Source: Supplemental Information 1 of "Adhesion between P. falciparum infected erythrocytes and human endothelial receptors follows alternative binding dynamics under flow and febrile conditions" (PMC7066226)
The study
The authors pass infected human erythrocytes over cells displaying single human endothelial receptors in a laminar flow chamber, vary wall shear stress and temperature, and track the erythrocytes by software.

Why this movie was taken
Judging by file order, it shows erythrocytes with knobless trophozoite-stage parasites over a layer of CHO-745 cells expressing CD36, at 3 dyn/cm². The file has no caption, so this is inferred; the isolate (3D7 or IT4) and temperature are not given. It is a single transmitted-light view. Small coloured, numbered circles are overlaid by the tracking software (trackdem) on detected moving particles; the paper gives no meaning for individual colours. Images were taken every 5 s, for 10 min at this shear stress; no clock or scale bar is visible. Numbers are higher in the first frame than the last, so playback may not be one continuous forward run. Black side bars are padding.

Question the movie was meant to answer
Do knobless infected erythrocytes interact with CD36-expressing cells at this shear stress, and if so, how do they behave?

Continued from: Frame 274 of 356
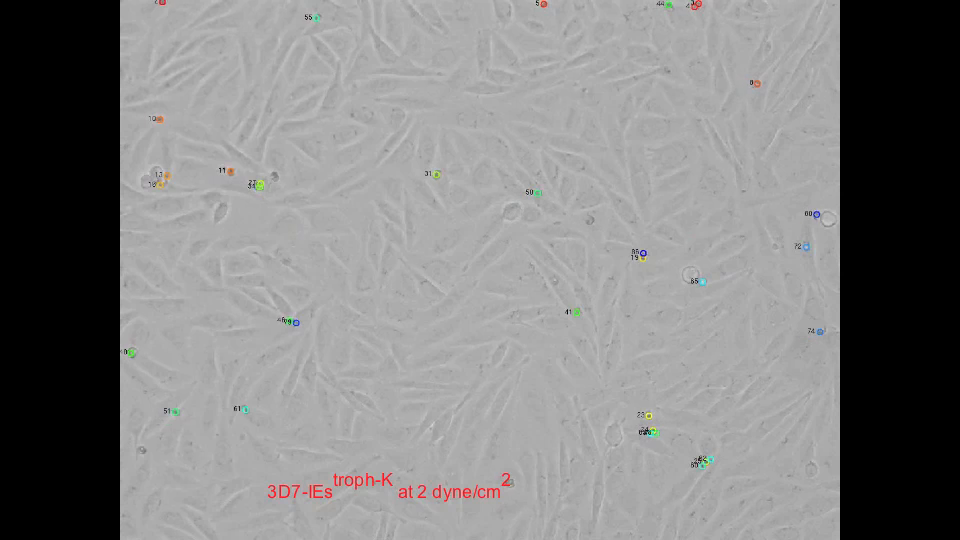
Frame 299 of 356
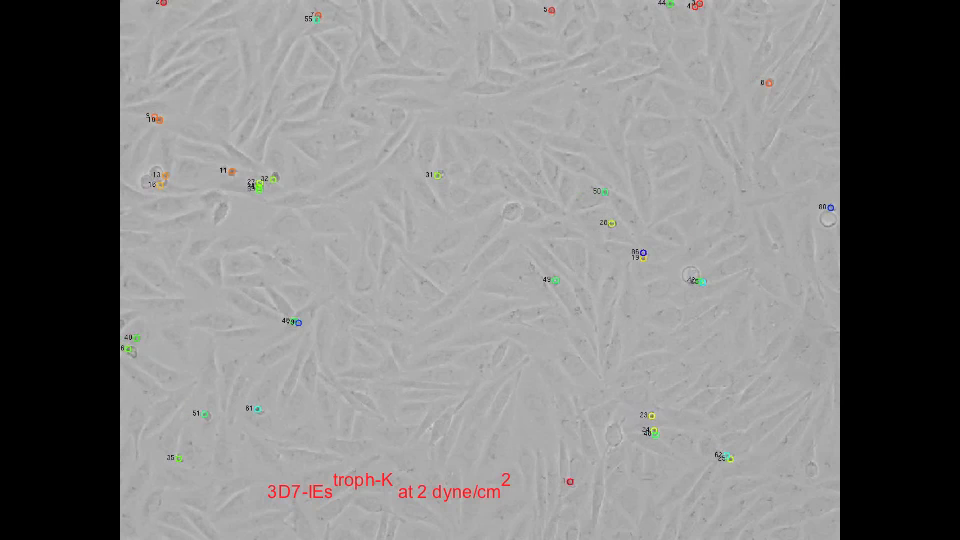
The infected erythrocytes still hold and slip, and each cell's contact with the CD36 layer sets how far it goes. In one late step several separated cells each advance by about half to one diameter, then nearly all slow sharply in the next. The coincidence involves a minority of the moving cells and is no stronger than chance would give, so a flow surge is possible but weakly supported. Many cells ignore it, including one toward the lower upstream side that slipped about 1.5 diameters early and then held. That cell probably gained enough PfEMP1–CD36 bonds to resist, or lodged against a CHO contour. A mid-layer cell covers about eight diameters at its own uneven pace.

At the downstream edge, a cell creeps around a rounded CHO cell instead of being swept past, so layer relief does steer and slow some cells.

The two marks on the touching pair near the lower edge change places progressively as it advances about two diameters. This may be two cells pivoting, a first hint of rotation, but duplicate detection is possible. Three dark cells creep several diameters, mostly before being marked, so tracks undercount slow rollers or sliders.

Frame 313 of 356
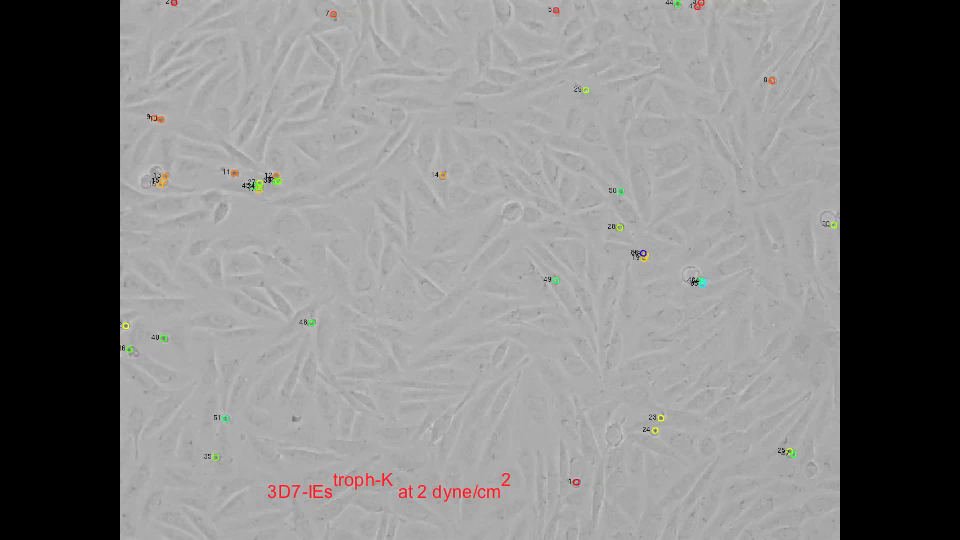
The infected erythrocytes still hold and slip, and this interval contains the movie's clearest shared surge: in one early step more than half of the tracked moving cells advance together. A brief rise in flow or a longer gap between images would do this. Cells yield to it unequally, several scarcely moving, so the number of PfEMP1–CD36 bonds or the CHO relief still decides how far each goes.

Toward the upstream lower edge, one cell holds, jumps about three diameters in that surge, slips about 1.5 more, then nearly stops. The downstream-edge cell slows during the second slip, then runs as that cell settles, covering about seven diameters in all. A third cell farther upstream brakes late. A common push cannot produce these later opposite responses, so bonds probably break and reform cell by cell. Many others barely shift.

The jumping cell loses its mark at its first leap yet stays plainly visible and still interacting, so tracking may miss some of the largest slips.

The downstream-edge cell is the presumed touching pair; its marks reduce to one for several images, then double again around what looks like one body, which weakens my hint of pivoting and favours duplicate detection. Rolling versus sliding remains unresolved.

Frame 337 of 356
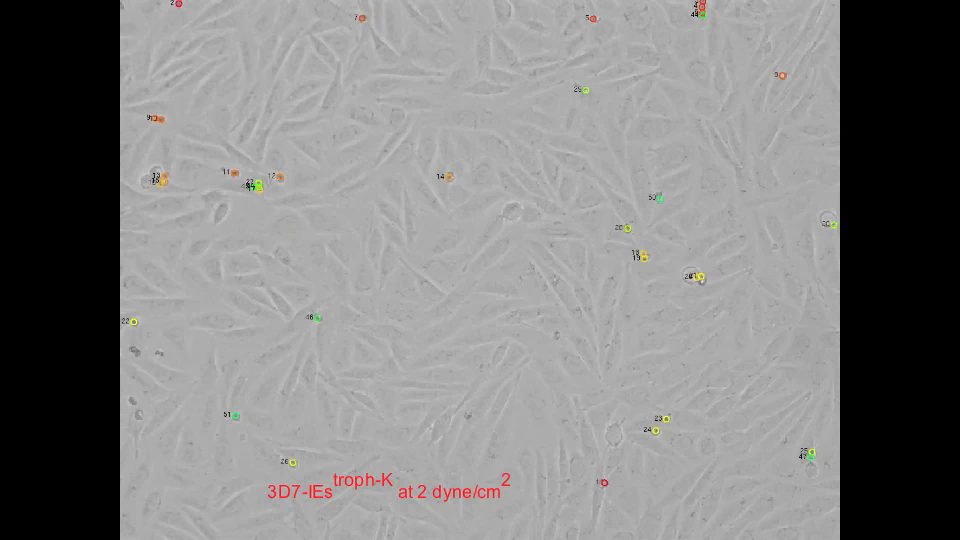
The infected erythrocytes keep switching between hold and slip, and the surges fall at different times in different cells. Along the upper edge one runs about five diameters, with its largest jump past midway, while another moves in two separate bursts. The paired marks near the lower downstream edge hold almost still, then advance about two diameters in the last step. Local PfEMP1–CD36 bond turnover, or CHO relief, probably sets this timing.

A cell near the lower upstream edge covers about ten diameters in bursts separated by near stops. Two unmarked dark bodies go farther: one holds for an image, then moves about 21 diameters. If that is one cell, and images are 5 s apart, it averages 4–5 µm/s, still far below free flow. Its outline alternates between a disc and a narrow, edge-on profile, so it probably turns over as it travels. Flipping of this kind is known for trophozoite-stage cells on endothelium (PMC6269544).

At the upstream edge a clump of dark bodies sits almost still, then sheds one that creeps away while the rest stays, so cells may stick to each other as well as to the layer. Several cells elsewhere stay nearly fixed. Whether slow cells roll or slide remains unresolved.

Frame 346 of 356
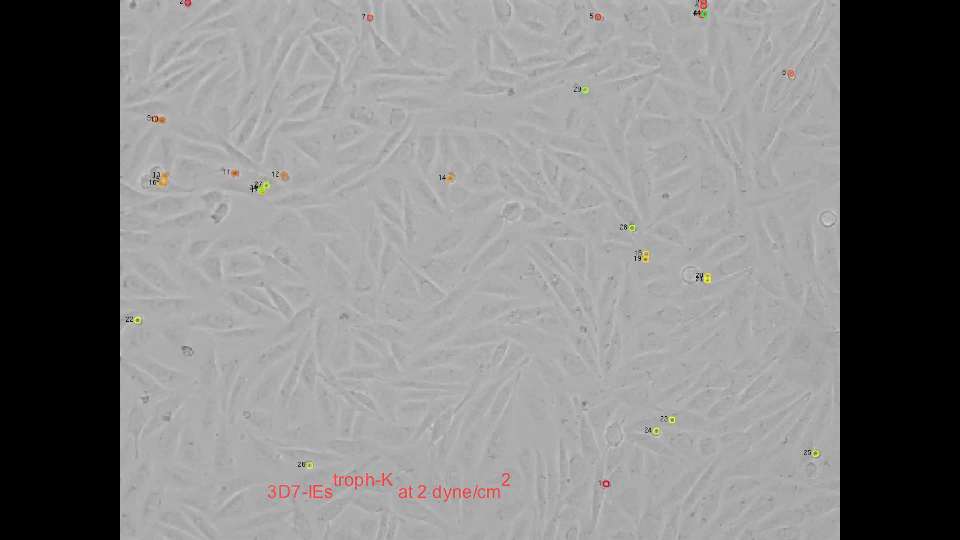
The infected erythrocytes continue to hold and slip out of step on the CD36 layer. Near the lower upstream edge, two unmarked neighbours separate in the last step: one slips about 1.5 diameters while the other almost holds. Similar flow with opposite responses again suggests that PfEMP1–CD36 bonds turn over separately in each cell, though CHO relief could contribute.

The remainder of the clump at the upstream edge, perhaps still more than one erythrocyte, creeps less than a diameter and then about three in each of two steps while changing outline. It may be tumbling, but its cells could also be rearranging. The fast unmarked cell mid-layer goes on for about 14 diameters, and its dark spot and outline keep changing, as in a cell turning over rather than sliding. Along the upper side, what seems to be one unmarked body covers about four diameters and then some sixteen in one step, suggesting very weak contact.

Three cells lose their marks yet remain on the layer, so vanishing marks do not report detachment. Many others barely shift, and rolling versus sliding is unresolved for these slow cells.

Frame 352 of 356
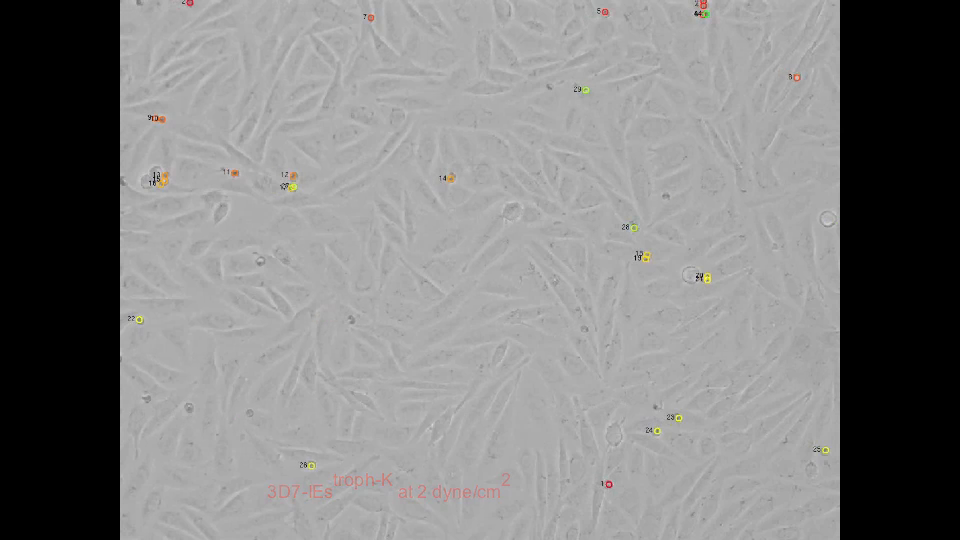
The infected erythrocytes still hold and slip out of step. The marked cell near the lower downstream edge holds, then slips about 1.5 diameters. A marked group upstream advances about four, more in the second step than the first, and draws level with a slower partner. Along the upper side, one unmarked dark body does the opposite, running about four diameters and then only about one. It probably gained PfEMP1–CD36 bonds, although CHO relief could have caught it.

Near the lower upstream edge, one unmarked cell travels about three diameters between neighbours that barely shift. The fast mid-layer cell covers about nine more. The clump remnant advances about four, then is no longer visible anywhere nearby, perhaps released. A compact body appears mid-layer between two images, but its origin is unclear.

An unmarked cell that creeps about one diameter shows a dark crescent whose open side swings round by roughly a quarter turn, in consistent steps, while the cell stays in focus. It therefore seems to pivot over its contact with the layer, which simple sliding would not require. This turning is seen in the plane of the layer, so it does not prove rolling, and most cells remain too small here to judge.

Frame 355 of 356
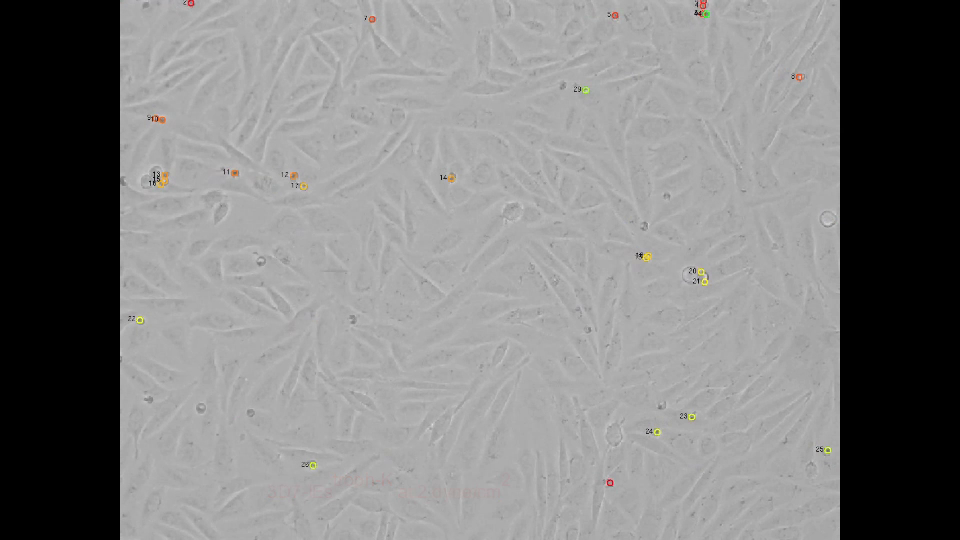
In this single image step, the knobless infected erythrocytes again slip unequally under the same flow, as expected if each depends on its own small set of PfEMP1–CD36 bonds. Near the lower upstream edge, the unmarked cell that had been travelling advances about another 1.5 diameters, while its neighbours on either side shift by a fraction of one. A marked cell on the upstream side slips a similar distance and its close partner stays put. The same contrast appears between two marked neighbours near the lower downstream side. Patchy CD36 or CHO relief could also separate such neighbours.

The mid-layer cell just upstream of the converging pair moves about one diameter and loses its mark without leaving the layer. Two marks beside a rounded CHO cell shift upstream, against the prevailing drift, so they probably report re-detection at its edge rather than erythrocyte movement. Many cells hardly move, so loss of knobs still permits holding at 2 dyn/cm²; one step cannot distinguish rolling from sliding.

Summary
Knobless 3D7 erythrocytes probably engage CD36 through PfEMP1 without its usual knob platform, and bond turnover, cell by cell, probably sets how fast each yields to drag. Times assume about 5 s per image, or three video frames. Cells already creep at frame 6 (about 10 s). By frame 58 (1.6 min) single cells brake and move on, and from frame 100 (2.8 min) neighbours do so out of step. Over the whole movie the steps of distant cells are almost uncorrelated. Only two events look shared: a pause between frames 181 and 184 (5 min) and a surge between frames 301 and 304 (8.4 min). The farthest tracked cell covers about 50 diameters in some 4 min, roughly 1.5 µm/s; one dark cell covers only about four in 8 min. More bodies lie on the layer at the end.

Track numbers are low and ordered by position in the last frames, here and in two other movies of the series, so tracking apparently started there and playback may be reversed. The rising cell number fits forward playback in a flow assay but does not prove it. My upstream/downstream labels and the order of hold, slip, capture and release are therefore provisional. Creep and unequal speeds are not.

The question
Largely answered for behaviour. Knobless infected erythrocytes do interact with the layer: over frames 6–355 they creep, pause and slip far below expected free-flow speed. Frames 100, 169, 241 and 313 best show neighbouring or separated cells responding differently to one flow. Behaviour is mixed, from slow unsteady translation to holds of a minute or more. Marks that never move overstate holding, since some lie on fixed specks or on rounded CHO cells. Rotation is visible in a few unmarked cells near the end (frames 313–355); for the rest, rolling versus sliding is not resolved.

The label reads 2 dyn/cm², so the inferred 3 dyn/cm² is not tested here. The label does not name the receptor, and this movie contains no CD36-negative, blocking or knobbed comparison, so CD36 dependence and any effect of knob loss remain unproven.

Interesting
1. Late in the movie a fast cell alternates between a disc and an edge-on profile, and a slow cell's dark crescent swings about a quarter turn. On endothelial cells, trophozoite-stage erythrocytes flip because of their flattened shape, which makes speed oscillate (PMC6269544). Some hold and slip here may be flipping rather than bond loss. I am fairly sure that these two cells turn, not that most do. Imaging several times per second at higher magnification would decide.

2. One lull and one surge involve most moving cells, yet some do not follow. A brief change in force may expose differences in bond number. The lull is the firmer of the two, and uneven image timing could cause both. Recording pressure and image timestamps, imposing steps in shear and measuring PfEMP1 per cell would separate these.

3. The layer carries more bodies at the end than at the start, and several cells appear mid-layer between two images, then creep. Capture would outpace release if playback is forward; if reversed, cells are being lost. The rise is fairly clear, its meaning uncertain. Timestamped images with manual counts, plus CD36 blockade, would decide.

